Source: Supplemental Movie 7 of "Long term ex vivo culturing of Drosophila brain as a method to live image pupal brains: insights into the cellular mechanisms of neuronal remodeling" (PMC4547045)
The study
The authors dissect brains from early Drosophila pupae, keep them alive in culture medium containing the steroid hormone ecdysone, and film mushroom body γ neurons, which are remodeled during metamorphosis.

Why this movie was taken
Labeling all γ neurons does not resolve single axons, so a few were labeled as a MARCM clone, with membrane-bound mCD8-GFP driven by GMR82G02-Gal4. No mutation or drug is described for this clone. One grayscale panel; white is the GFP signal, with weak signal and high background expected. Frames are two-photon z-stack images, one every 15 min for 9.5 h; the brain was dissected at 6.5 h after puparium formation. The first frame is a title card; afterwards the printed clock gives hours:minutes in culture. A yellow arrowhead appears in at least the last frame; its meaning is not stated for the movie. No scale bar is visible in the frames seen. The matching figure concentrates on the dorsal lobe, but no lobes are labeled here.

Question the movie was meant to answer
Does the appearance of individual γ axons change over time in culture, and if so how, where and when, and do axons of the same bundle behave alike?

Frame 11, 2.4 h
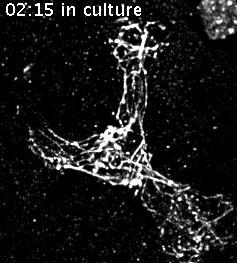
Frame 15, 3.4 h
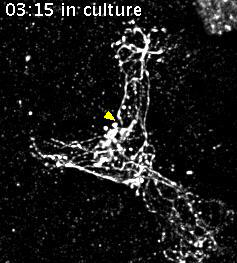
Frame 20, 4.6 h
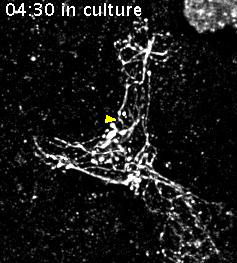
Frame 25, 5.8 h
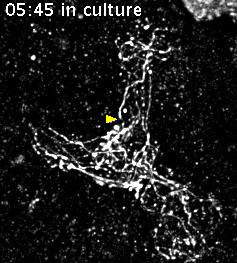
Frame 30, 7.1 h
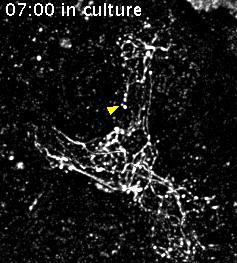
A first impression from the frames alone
Several processes weaken at the same level, at the foot of the dorsal lobe, while the shafts above survive. Seen: the peduncle-side axon's link to the lobe base is thinner than its shaft from about 03:15 and is gone by 05:45. The thick diagonal strand breaks into beads where it meets the dorsal shafts at about 06:00-06:30. The medial-side axon dims or gaps just above its fork at 08:30-08:45, though it is traceable again at the end. The shafts higher up stay smoother. Inference: the start of the dorsal branch may be a preferred failure site (branch-point cytoskeleton, local tension or a glial boundary), so breaks would not be placed at random. The notes treat these as separate events.

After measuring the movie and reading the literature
One axon snaps at its base; others don't
In this cultured fly brain one of three labelled nerve processes really breaks near the base of its upward branch, as the authors already marked, but the other two do not break first at that level and a second brain gives a mixed picture.

Gamma neurons of the fly mushroom body dismantle their larval axon branches in the pupa. The first reader proposed that several labelled processes fail at one level, the foot of the dorsal lobe, while the shafts above survive, and that this marks a preferred breaking site. The tests that this needs, many single-cell clones, z-planes at the break times and cytoskeletal or glial markers, cannot be run here.

One of the three named processes behaves as described. The axon on the peduncle side is thin at its foot from the start, so the thinning is not an event at 03:15. Its link looks continuous at 05:30, is in pieces at 05:45-06:00 and is gone by 06:15. In 15 of 15 frames from 06:00 the foot holds a gap at about background while the shaft stays bright. The free end then recedes.

The other two do not fit well. On the medial-side axon the part next to the fork keeps 80-88% of its starting signal until 07:30, when the shaft above is below half. That advantage is lost later, and the 08:30 gap falls in a dim frame and is traceable again at the end. Around the thick diagonal strand, the shafts above the junction fade first, although late in the movie the junction is as weak or weaker, and early saturation hides loss in the strand.

A second clone, Video8, is mixed. One dorsal branch loses its far part while the foot stands. The other thins in its lower half early, keeping a short stub, which speaks somewhat for the reader's idea. Neither shows a lasting gap at the foot.

Depth may add to the impression of a common level: in the first stack of this brain, the lateral axon and diagonal strand pass to a deeper plane just here. Whether this matters at the break times is inferred, not seen.

The best explanation is the authors' own: each axon blebs and is then cut at its own time and place. They mark the lateral foot break in Figure 6A3-A6 and title the section 'initiated with a proximal axonal break', yet write that break positions seem random. Fixed-tissue work found heavy fragmentation at the dorsal tip at 6 h after puparium formation with few fragments in the peduncle, which does not suggest foot-first failure.

With three processes and two further branches, a modest bias toward the lower branch is neither shown nor excluded. The real event is already in the paper; the shared failure level and its proposed causes are not supported.

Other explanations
A. The foot of the dorsal branch is a preferred severing site: for, one clear foot break, the authors' heading 'proximal axonal break', and the early lower-half thinning of the Video8 left branch; against, medial axon best preserved at its fork until 07:30 and Video8 right branch foot last. Mechanism (cytoskeleton, tension, glia) untested. ~13%.
B. The gaps are purely depth, projection or brightness effects: for, depth change at the foot at time zero, dim frames 28 and 36, and transient lower-shaft dimming of both Video8 branches around 00:40 that recovers in the right one; against, the lateral gap is present in 15 of 15 frames from 06:00 and its free end recedes. Plausible for the medial 08:30 gap; ~7% as a full account.
C. Arrowhead overlay or compression halo makes the lateral gap: yellow pixels were masked, the arrow moves, and the gap is in Figure 6A5-A6. ~2%.

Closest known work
PMC4547045 (source, opened) is nearest: same movie, same lateral foot break, 1-2 nicks per axon, different timing within a bundle; differs in saying nick positions look random. Nothing is left as new except the unsupported claim of a shared level. PMC3897647 (opened at keyword passages): fixed brains; at 6 h APF gamma axons largely fragmented at the dorsal tip, few fragments in the peduncle, astrocytes infiltrating the lobes; it does not support a foot-first order but did not follow single axons. PMC9838636 (opened at keyword passages): live motor axon pruning, microtubule disassembly before pruning; other neuron type. PMC7988174 (Orion; abstract opening only): not about break position. Six searches returned no map of first-break positions in gamma axons.

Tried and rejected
Shared failure level in straightened profiles with background nulls: lasting gap in 1 of 3. Same test in Video8: right branch foot last, left branch weaker in its lower half; my earlier view that both Video8 branches go the other way was wrong and is withdrawn. Early Video8 landmarks (frames 3-7) lag behind the drift, so those values are not used alone; images were read instead. The right-branch foot also gains signal as the lobe shortens, so its rise is not treated as biology. Depth from Video9: time zero only. Videos 2 and 4 cannot resolve single breaks. Traces hop between neighbours in some frames, so windows carry the argument for the medial and diagonal processes.

